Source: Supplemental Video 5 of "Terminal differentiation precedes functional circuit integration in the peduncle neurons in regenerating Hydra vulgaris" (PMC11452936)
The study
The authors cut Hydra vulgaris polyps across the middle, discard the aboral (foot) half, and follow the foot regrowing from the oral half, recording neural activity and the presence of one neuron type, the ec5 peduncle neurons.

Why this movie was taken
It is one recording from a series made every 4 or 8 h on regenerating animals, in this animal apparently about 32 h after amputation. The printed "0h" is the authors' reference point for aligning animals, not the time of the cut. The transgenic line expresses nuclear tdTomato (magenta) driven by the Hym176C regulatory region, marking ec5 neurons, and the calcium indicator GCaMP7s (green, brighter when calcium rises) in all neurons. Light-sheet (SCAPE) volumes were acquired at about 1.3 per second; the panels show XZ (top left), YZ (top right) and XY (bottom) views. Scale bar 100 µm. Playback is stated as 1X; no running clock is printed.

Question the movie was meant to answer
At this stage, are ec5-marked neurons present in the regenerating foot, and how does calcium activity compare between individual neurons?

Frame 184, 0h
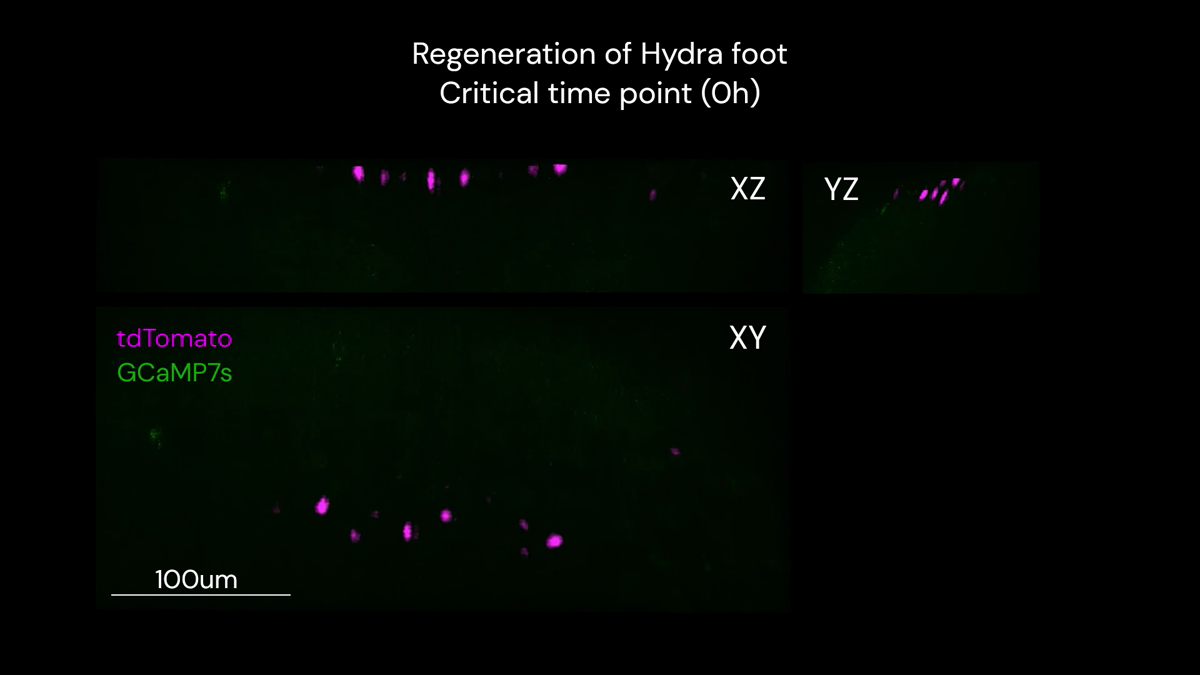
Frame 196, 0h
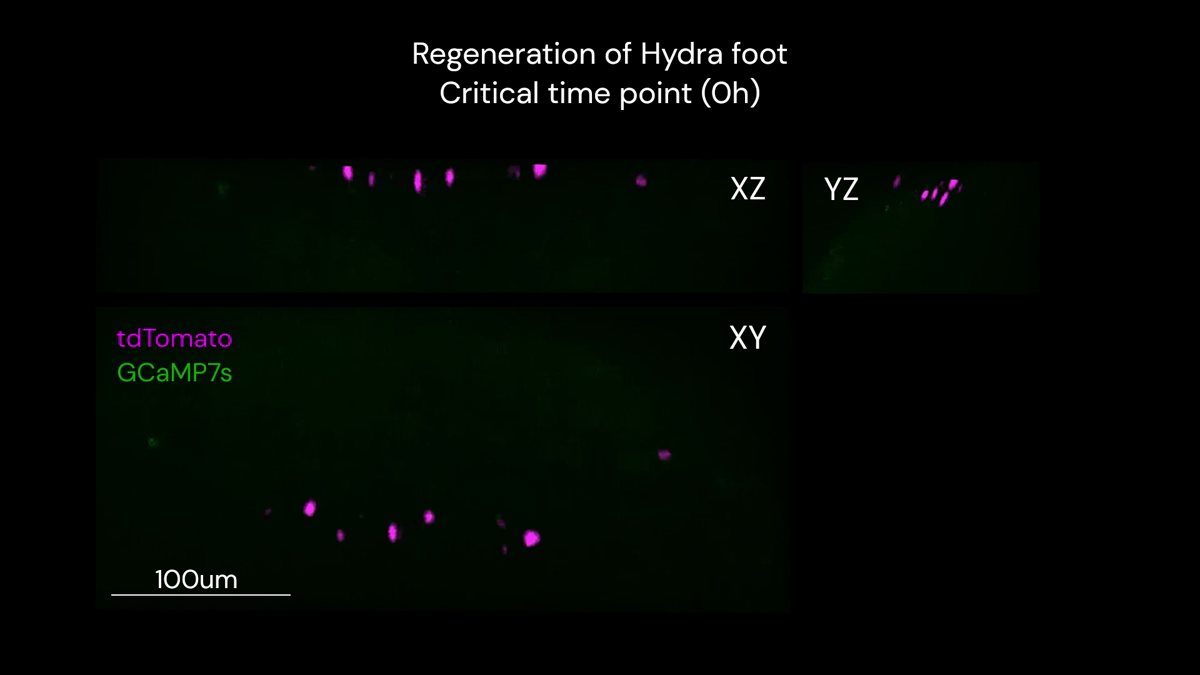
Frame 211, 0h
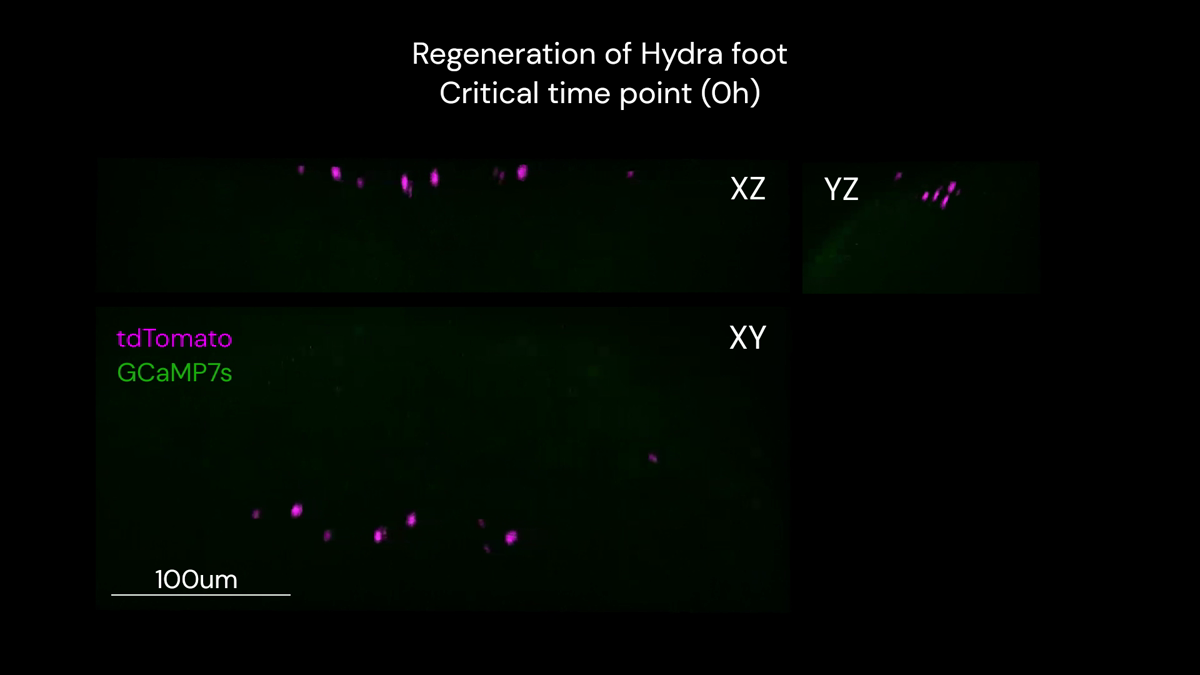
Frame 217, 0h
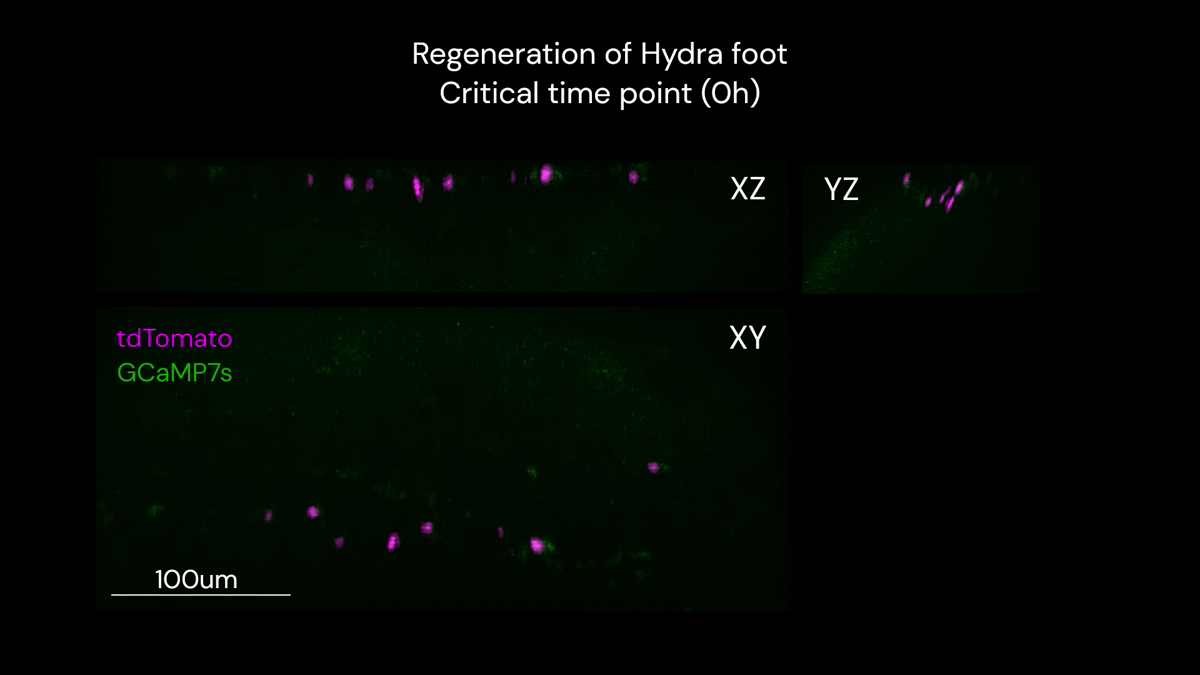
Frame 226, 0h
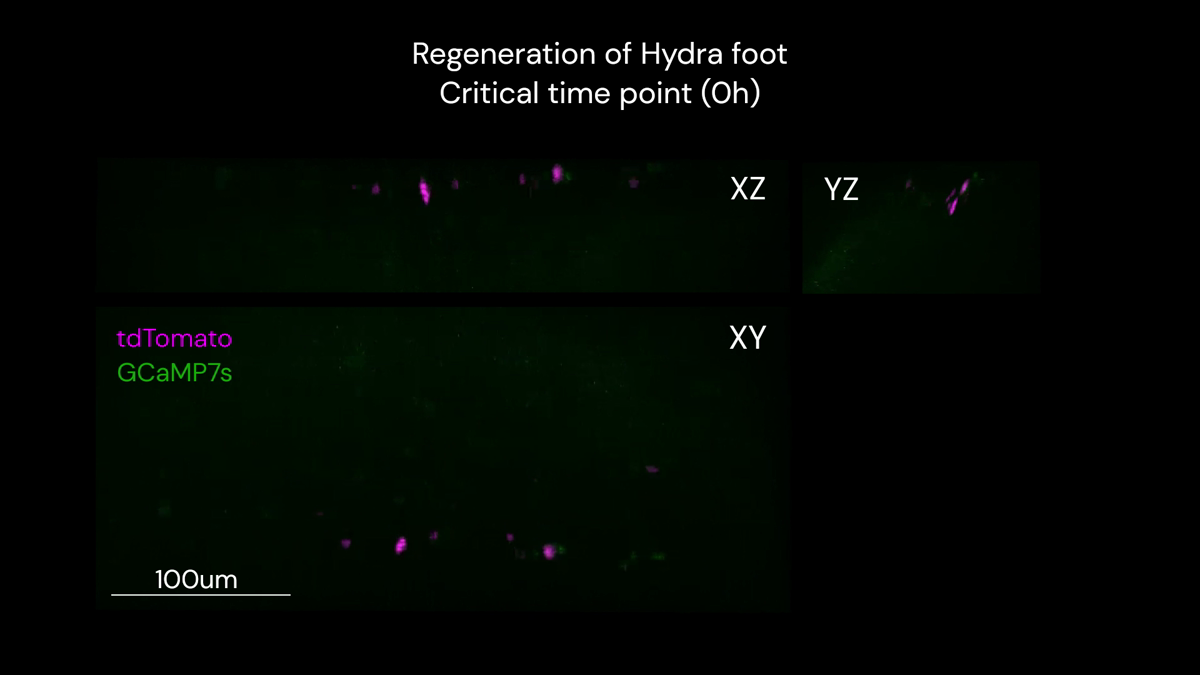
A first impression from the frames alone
Tissue strain changes sign at the strongest ec5 neuron: the row stretches while the tissue beyond it shortens, and the reverse occurs in silence. The earlier summary treated row lengthening as one whole-tissue response. Rough readings from the sheets suggest two opposite responses. Between frames 208 and 255, the distance from the brighter middle nucleus to the strongest nucleus grows from about 73 to 98 µm. Over the same time, the straight-line XY gap from the strongest to the distant nucleus shrinks from about 90 to 74 µm, and its component along the row from about 79 to 50 µm. The span along the row from the middle nucleus to the distant one stays near 140-150 µm. The middle pair also spreads apart (about 18 to 24 µm), so the row itself stretches; the strongest cell is not simply sliding. In the preceding silence (frames 184-208) both changes ran the other way. Inference: volleys may trigger a contraction centred beyond the strongest ec5 neuron, where GCaMP7s patches also appear, and this focus pulls the row toward itself. That would place the most active marked neuron next to the actively contracting tissue, with the quiet marked cells in passively stretched tissue. It weakens the idea that the row lengthens only because it lies across uniformly contracting fibres. Bending contributes, because the distant nucleus sinks relative to the strongest one, although the depth change looks too small to account for the whole loss of distance.

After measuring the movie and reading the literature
Regrowing Hydra foot deforms unevenly during nerve bursts
In one regrowing Hydra foot, at two of three nerve flashes one marked neuron moved away from a row of marked neurons and closer to a lone one off to the side, but where the tissue straight ahead of it could be followed that tissue did not shorten, so uneven stretching and sliding of the body wall fits better than a contraction centred just beyond the neuron.

During contraction bursts Hydra shortens and its neurons flash together. In this foot, about 32 h after the cut, a few ec5 nuclei form a row. Does tissue on two sides of the strongest one, S, strain in opposite directions, and does that reveal a contraction centre beyond it?

What could not be tested comes first. There is one animal and one distant nucleus, D. No muscle signal was recorded, and for about 55% of the S-D shortening (frames 212-215 and 236-239) nothing straight ahead of S was visible on both sides of the step. Other movies could not decide it: too few nuclei survived tracking through bursts.

The distances are real. I tracked nuclei in every volume. From frame 212 to 239 the gap from the middle nucleus to S grew from 73.6 to 95.0 µm while S-D fell from 90.6 to 68.0; both ran the other way in the preceding quiet period, with jitter near 0.5 µm. D keeps its identity. Depth changes the chords by at most 2 µm where measured, though the wall could bulge above the imaged volume.

The pattern is less general than proposed. Opposite steps occur at two of three volleys, and from 239 to 299 both gaps grow. D lies about 45 µm to the side of S, and only the X part of the gap shrinks. A GCaMP patch straight ahead of S stays 59-63 µm away in frames 215-236 while the row gap grows 9 µm and S-D loses 10. In the first bout a patch stays 70-73 µm ahead in frames 20-59 while the row gap grows 7 µm; D is not visible then. So in two of two followable stretches the tissue ahead did not shorten. An upper patch keeps its distance to D, but its late positions were read by eye.

I therefore favour uneven sliding or twisting of a curved foot held between coverslips, with true stretch of the row; this mechanism is inferred, at about 60%. Against it, displacement in frames 212-218 is largest at S and near zero in X at D, as a local focus would produce, and intact feet showed no widening with activity. A brief or sideways focus remains possible.

The source paper reports calcium and cell counts, not strain. The nearest paper opened, PMC11925399, already describes opposite local strains in regenerating Hydra. PMC8528277 describes non-isometric contraction, and PMC7452734 body-wide muscle activation. What remains is a small example seen between identified neurons; the contraction centre is not supported.

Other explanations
1. Contraction focus beyond S (the reader's). For: the 212-218 displacement gradient, early S1-S stretch, two volley-timed steps. Against: constant forward-patch distance, no step of that sign at the third volley, and both gaps growing in 239-299. A brief focus at 212-215 or 236-239, or one off to the side between S and D, is not excluded. 25%.
2. Bending or bulging. Chord tilt is excluded where depth was measured, but the arc from S to D could bulge above the volume, whose top S nearly touches. 10%.
3. Rolling-scan distortion: it should vanish when motion stops, yet the shortening persists to frame 260. About 2%.
4. Identity error of D or S: D continuous over 179-260, triad around S preserved. About 3%.
Homogeneous strain alone does not fit: uniform X stretch would lengthen the X gap from S to D.

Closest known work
PMC11925399 (passages opened), nearest: regenerating Hydra tissue deforms non-uniformly, stretching at future head and foot while ordered regions compress along their fibres. Same: opposite local strains in regenerating Hydra, foot included. Differs: tissue spheroids, actin labels, no neurons. What is left as new: only that uneven strain is seen between identified ec5 neurons at neural volleys, in one animal.
PMC8528277 (passages opened): large non-isometric deformation of Hydra in contraction, 2D imaging shifts apparent neuron positions. Differs: intact animals, a tracking method.
PMC7452734 (passages opened): muscle activated synchronously over the body in contraction bursts; speaks against a local focus, but in intact animals.
PMC8144215 and PMC8324302: search abstracts only, not opened.

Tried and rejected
First XY-XZ depth match settled on a wrong scale, replaced by a seeded regression. Automatic tracking of S failed at 239, re-seeded. Spread of nuclei against green elsewhere: both spreads fall with activity in intact feet, so circumferential widening is not supported; detected-cell numbers vary. Local strain at bursts in three other movies: too few surviving tracks. First-bout patch before frame 20: identity ambiguous, dropped. Uniform affine strain: set aside by the shrinking X gap.

